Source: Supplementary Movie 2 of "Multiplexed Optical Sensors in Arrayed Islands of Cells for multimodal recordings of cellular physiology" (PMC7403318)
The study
The authors print lentiviruses encoding different fluorescent sensors as small spots with a microarray printer, plate cells over them, and record many sensors in parallel in one dish, in HEK293 cells and in human iPSC-derived cardiomyocytes.

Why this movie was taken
It examines the patterning in cultured human iPSC-derived cardiomyocytes (iCell, described as about 95% pure). Fibronectin coats the whole polyacrylamide gel, so cells are not physically confined to islands. Three virus spots, 1 mm apart centre to centre, all encode the same sensor, superecliptic pHluorin in the cytosol (a pH sensor based on GFP), under a CMV promoter. Greyscale signal is taken to be this sensor's fluorescence; cells without it appear dark. No drug treatment is mentioned. Single panel, three spots on a diagonal. The description states one image every 5 min over 48 h; the file has only about 261 distinct frames, so the true interval per frame is uncertain. No clock or scale bar is visible; time since plating is not given.

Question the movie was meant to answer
Which cells express the printed sensor, and where are they over time relative to the printed spots?

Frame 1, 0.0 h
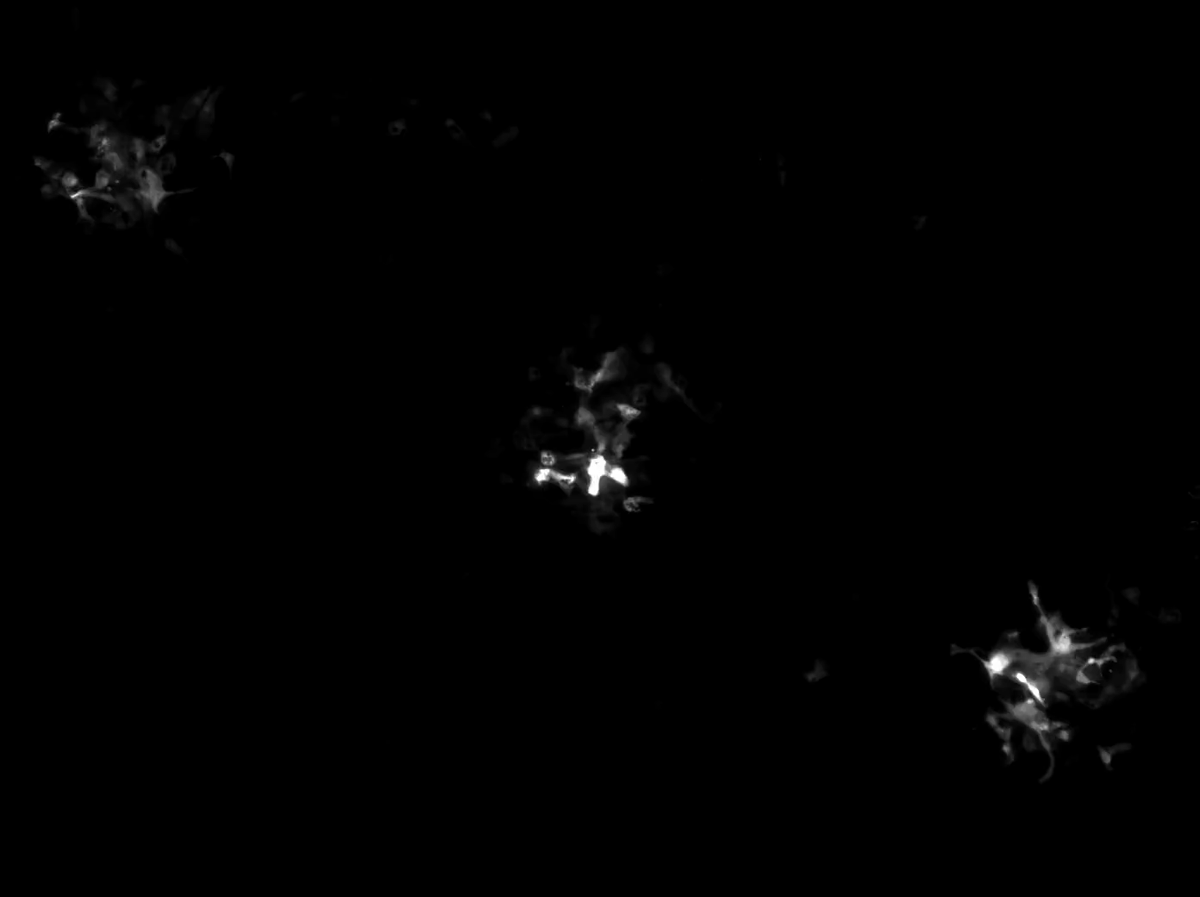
Lentivirus printed on the gel at three spots infects the cells that settle there: the virus enters, reverse-transcribes its genome and integrates it, and the CMV promoter then drives superecliptic pHluorin in the cytosol. Because integration is permanent, the sensor marks a cell and any descendants wherever they go. Fibronectin covers the whole gel, so nothing physical holds cells in place. The pattern can persist only if the virus stays where it was printed and the labelled cells stay put, which is what the movie tests. Cardiomyocytes in culture usually migrate and divide little, whereas the few percent of non-myocytes may do both.

Expression is already under way, so infection preceded this frame. Each spot holds a cluster of labelled cells, many spread and extending tapered processes, which shows they are attached to the matrix. Neighbours differ widely in brightness, probably through differences in viral copy number, integration site and how long each has been expressing; cytosolic pH and cell thickness also affect the signal. A few dim cells lie outside the clusters, including a loose row beside the upper spot and one between the central and lower spots, so either some virus strayed or some infected cells moved. Unlabelled cells probably fill the dark gaps, but this channel cannot show them.

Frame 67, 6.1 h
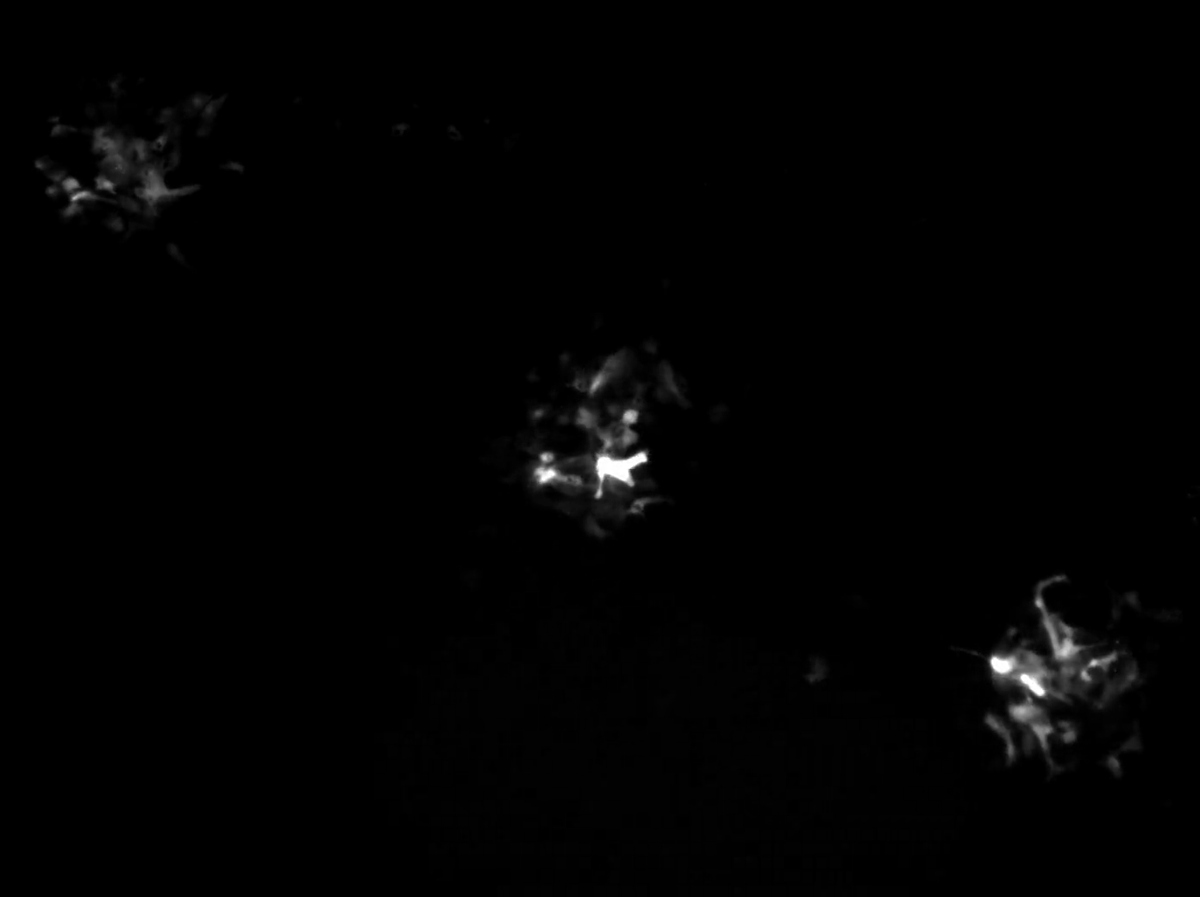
The labelled cells are remodelling their shape without leaving their spots: over six hours they extend and withdraw processes, but each cluster keeps nearly the same footprint. This probably reflects actin-driven protrusion, adhesion to fibronectin and myosin-driven retraction, with little net movement of the cell body.

The brightest pair in the central spot is the most active. One cell first draws in its blunt lower lobe, leaving a thin tail. By about 5 h the two outlines have merged, and an arm then reaches outward over the last hour. Contact or overlap is likelier than fusion, but their saturated signal hides any boundary. A neighbour above them compacts into a rounder body; retraction, early death or preparation to divide could all explain that. At the spot's outer margin, the long process of a dim spindle cell thins by about 5 h, and its far end stands apart as a small rounded body by 6 h, probably a second cell that had overlapped the process. In the lower spot, a long process bends into a hook while its cell body stays put.

The lone cell between the spots barely moves. Dim outliers near the upper spot fade, but in one step between 0.5 and 0.9 h that also dims the upper spot itself and not the other clusters, so a focus or illumination change explains it better than lost expression or detachment. No new labelled population appears between spots, so the printed pattern is holding.

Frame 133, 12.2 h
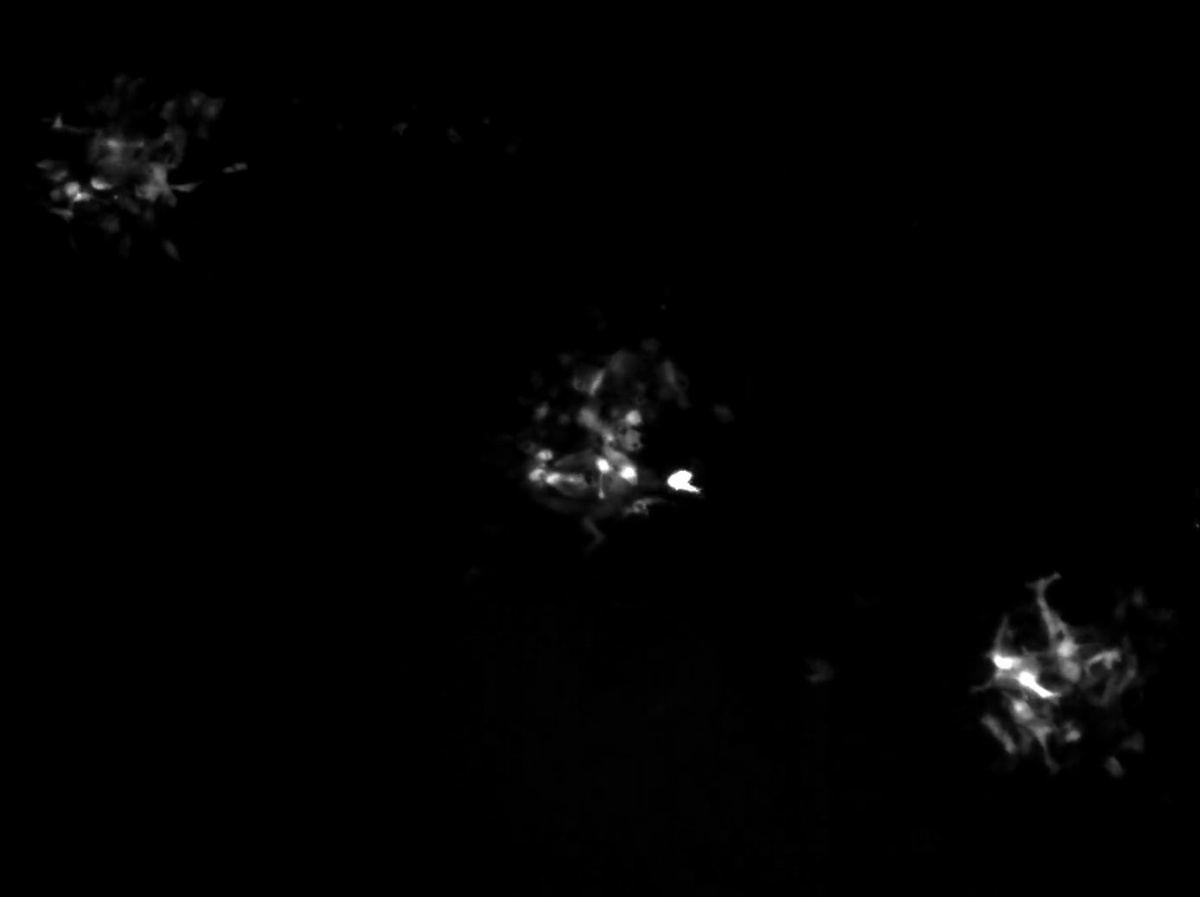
The brightest cell in the central spot migrates out of its cluster, the first clear departure in this movie. It stretches outward from about 8 to 10 h while its rear stays among its neighbours, then frees that rear by 11 h and compacts, keeping a short outward tip, by 12 h. This order fits actin-driven protrusion, new adhesion to fibronectin, then myosin-driven rear release. Scaled by the 1 mm spot spacing, the cell body moves roughly 120 µm in a few hours, so it is probably one of the non-myocytes, though the sensor cannot identify cell type. Rounding could be recoil, a pause or preparation to divide.

Its exit uncovers two dimmer, separate cell bodies, which supports overlap over fusion in the earlier merged outline.

The other labelled cells mostly stay put. In the lower spot, the bright cell at the edge loses its thin outward process and extends others. The lone cell between spots remains, so the pattern holds apart from rare movers.

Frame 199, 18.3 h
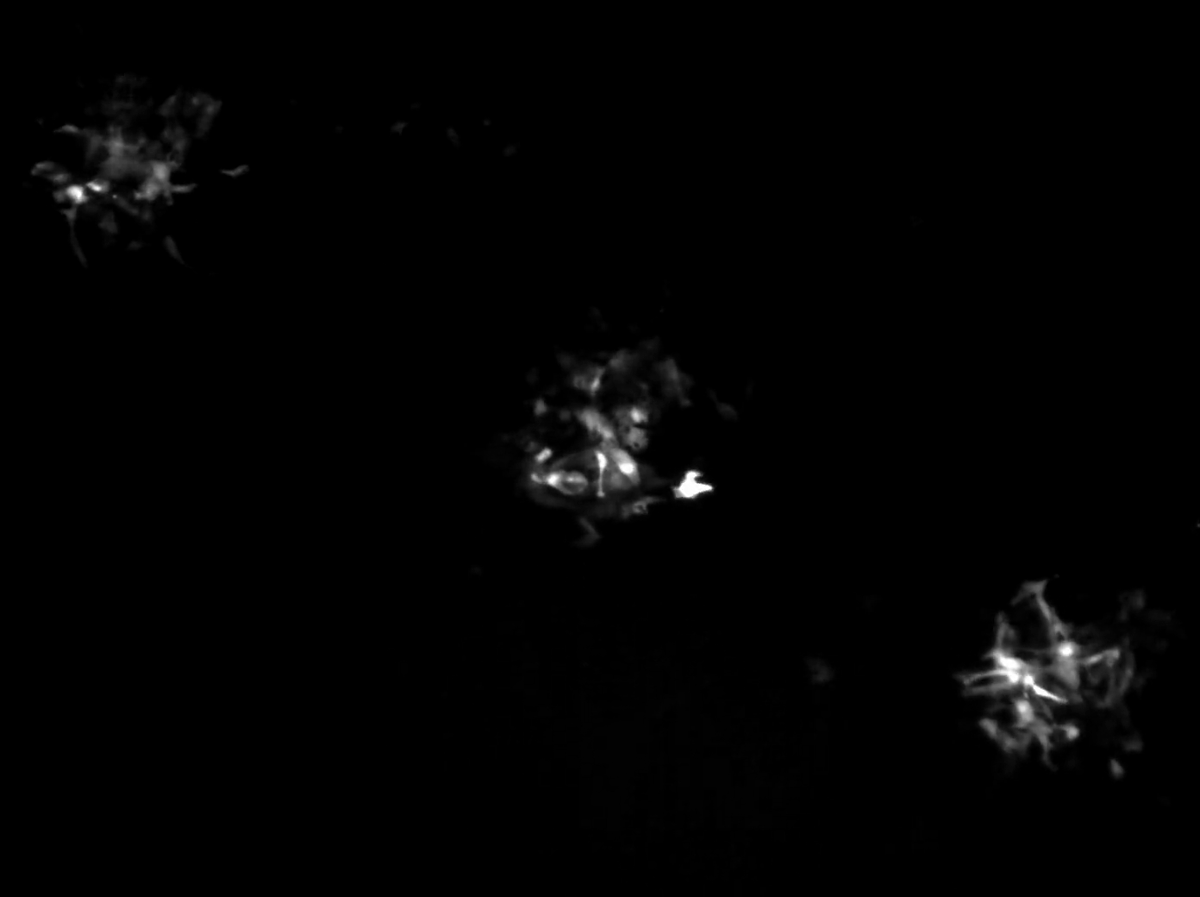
The departed cell keeps probing the fibronectin but stops travelling. It drives a long process away from the central spot by 13 to 14 h, reaching roughly 140 µm end to end, then shortens by about 15 h as tip and rear both draw in, and spends the next three hours as a compact body reshaping short lobes. Its net shift is only about 20 µm, so the front probably failed to hold adhesions strong enough to pull the body forward; unseen, unlabelled neighbours could also have blocked it. It remains a single body, which weakens the earlier suggestion that rounding prepared it for division, and its sustained motility argues against death.

In the lower spot, the bright edge cell spreads: its compact body thins as several outward arms fan out, most clearly from about 16 h, redistributing cytosolic sensor into processes. A cell at the upper spot's lower margin lengthens a thin process steadily, from a faint strand of about 60 µm at 12 h to a thicker one of about 85 µm by 18 h. Both extensions stay close to their clusters, and the gaps gain no new labelled population.

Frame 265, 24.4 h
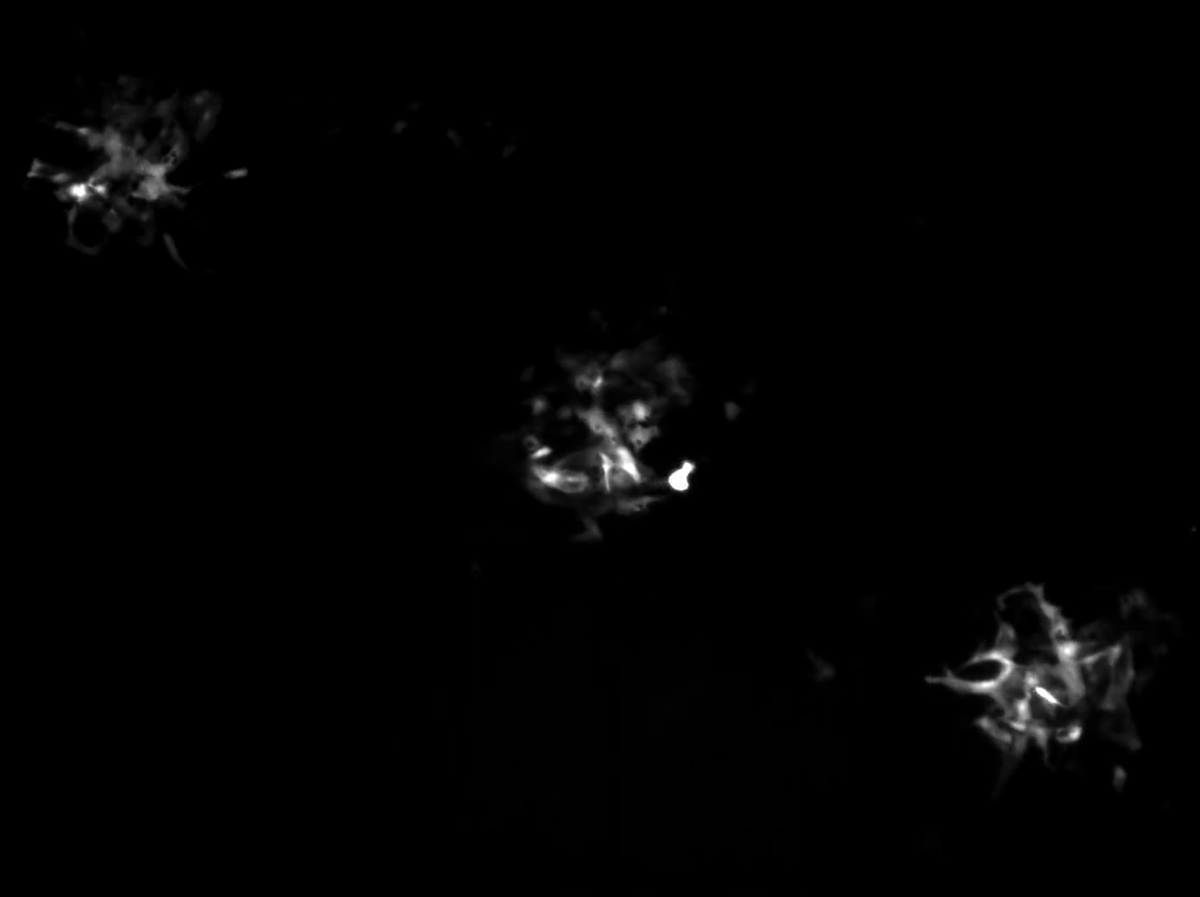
The edge cell of the lower spot rearranges its arms around a dark space. It draws in its middle arm between about 20.5 and 22.5 h, leaving a notch open to the outside between an upper arm and a longer lower one. The two arms then converge, so that from about 23.4 h a rim of cytosol, faint on its outer side, encloses a space of roughly 75 by 35 µm, and the lower arm tapers into one process that reaches about 50 µm farther out than at 18 h. Because the space began as an open notch, it is not a vacuole. It could be bare matrix between two arms, or an unlabelled cell that the arms grow around.

Other processes also bend: one above this cell arches over, and one at the upper spot's lower margin curves into a loop. Recurrence at two spots suggests labelled cells are wrapping around unlabelled neighbours, probably cardiomyocyte clumps, though these are unseen.

The departed cell reaches back toward its cluster from about 20.5 h, stretching to roughly 85 µm with a forked front by 23 h, then withdraws it and is compact again by 23.7 h, about 30 µm from where it began. The gaps still gain no labelled population, so local remodelling leaves the pattern intact.

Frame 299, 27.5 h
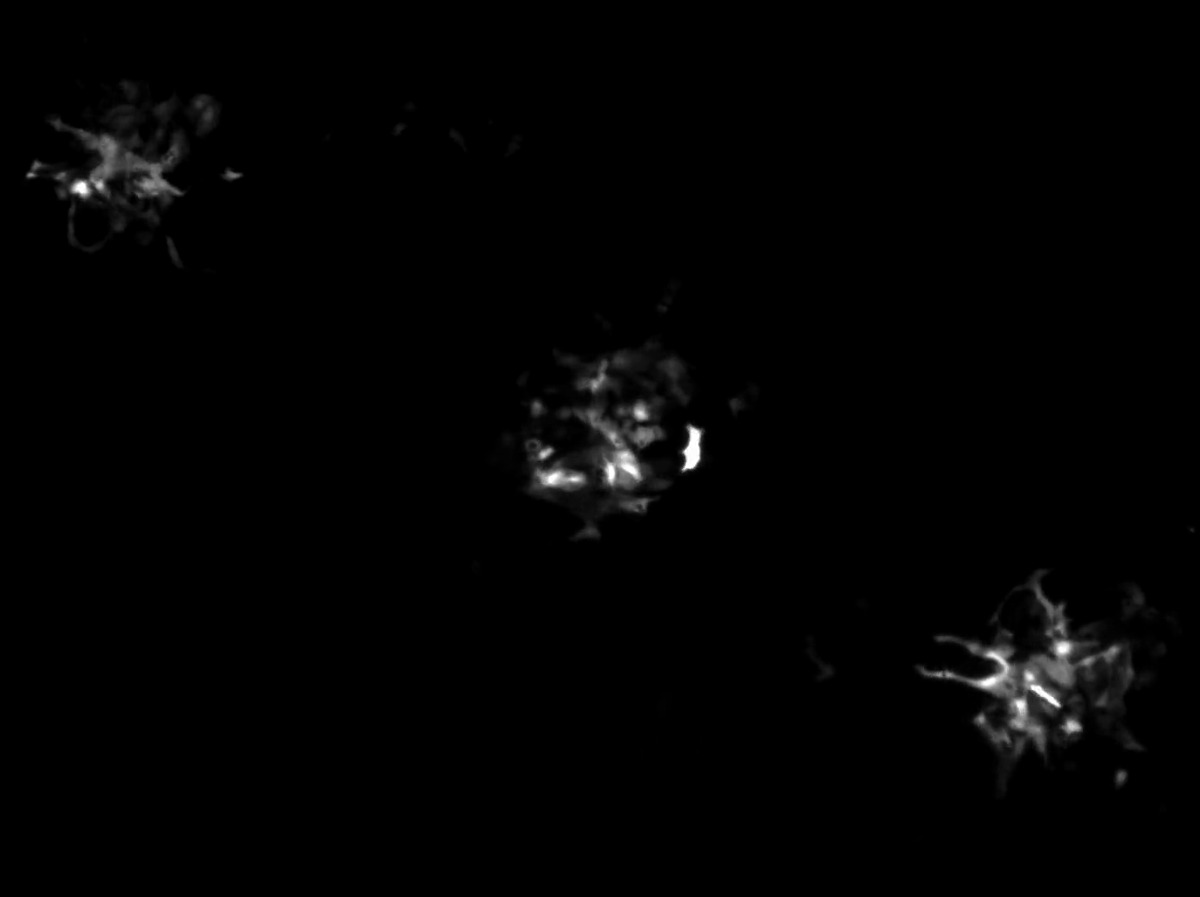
The edge cell in the lower spot reopens its ring and becomes a two-armed fork. The thin outer rim parts at about 25 h. The lower arm loses its outward tip and curls like a claw until about 26 h, then its tip splays and extends, while a new branch from the upper rim grows outward until that arm is roughly 100 µm long. Bare matrix or an unlabelled neighbour remains possible in the space between them. The outer strand probably thinned and snapped or detached under actomyosin tension, and the freed ends then regained traction on fibronectin. The neighbouring arch also thins and draws out to a point, whereas the upper spot's loop persists.

The departed cell travels again. Its leading lobe swings outward by 26 h, then bends and elongates along the cluster's margin by 27 h before the rear follows, a net shift of about 50 µm. It skirts the central spot without rejoining it, and the gaps gain no new labelled population.

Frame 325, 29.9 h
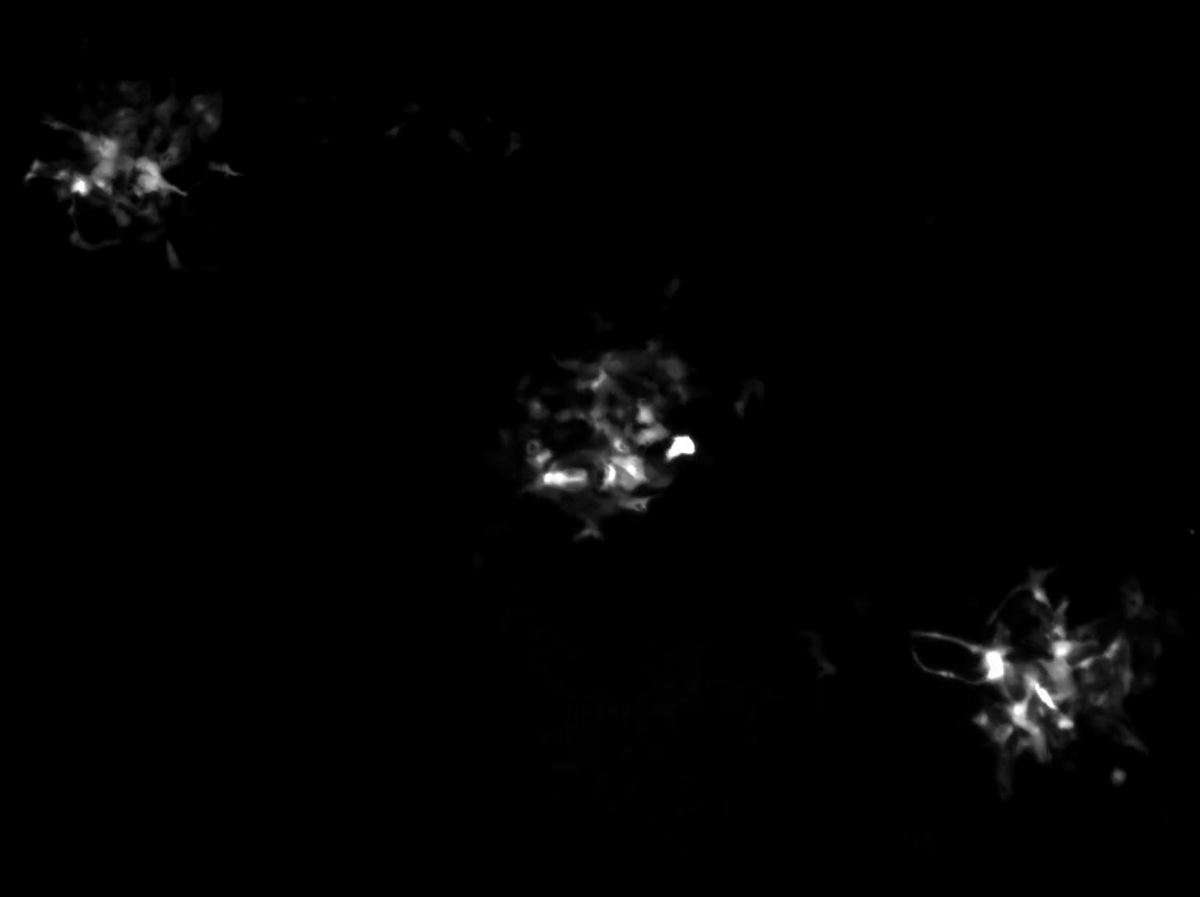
The edge cell in the lower spot pulls most of its cytoplasm into a compact body while its two arms thin and curve toward each other. The fork's base thickens and brightens from about 28.7 h, and by 29.9 h the arm tips have come within about 25 µm of each other without joining, nearly enclosing a dark space of about 120 by 80 µm. Cytosol draining from the arms into a taller body would explain the brightening without a pH change. Arms that bow around the same space twice favour an unlabelled obstacle, probably a neighbouring cell or clump, over bare matrix, though it remains unseen.

The departed cell turns back toward the central spot. It bends its upper end inward by 28.7 h, extends a process to the cluster's margin by 29.1 h, then draws in its rear and compacts, moving about 20 µm. Contact with the cluster is possible but unresolved.

In the upper spot, two cell bodies also become brighter and more compact. The gaps gain no new labelled population, so the pattern holds.

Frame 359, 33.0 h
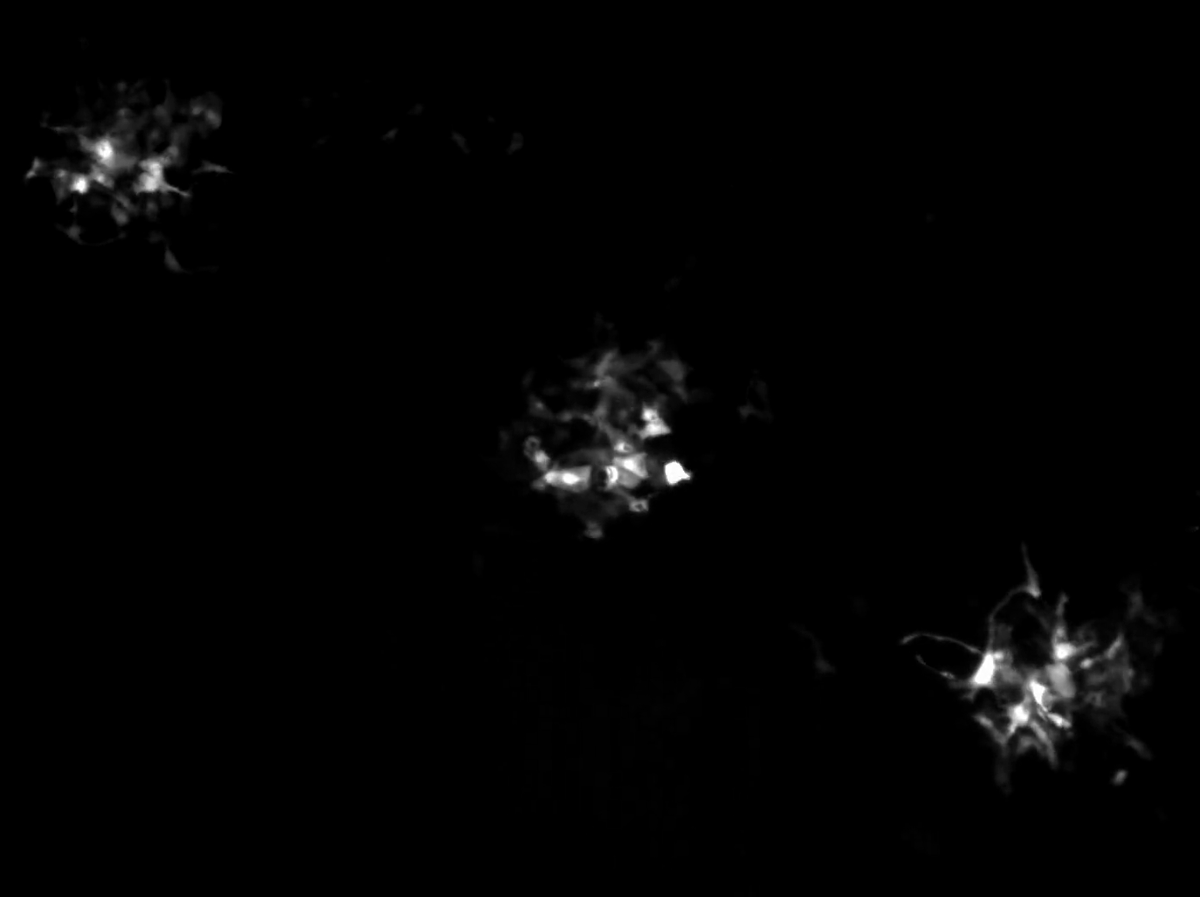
The departed cell crawls along the margin of the central spot in a stepwise cycle. It pushes a lobe along the margin by 30.5 h, shifts its body into it by 31.5 h, and turns its long axis toward the cluster at 32 h. It then compacts by 33 h beside the cluster, having moved about 50 µm overall. Contact may be guiding or stopping it, but unlabelled neighbours could do the same.

In the lower spot, the edge cell's arms draw apart before closing. The gap between their tips widens from about 30.5 h, and the lower arm becomes thin and beaded while the upper one reaches slightly farther out. The arched neighbour reverses its thinning: its curved leg becomes brighter and continuous toward the edge cell, and its apex drives a spike about 50 µm outward, probably as cytosol flows back into regrowing processes.

The upper spot's loop fades, perhaps by thinning. The gaps gain no new labelled population.

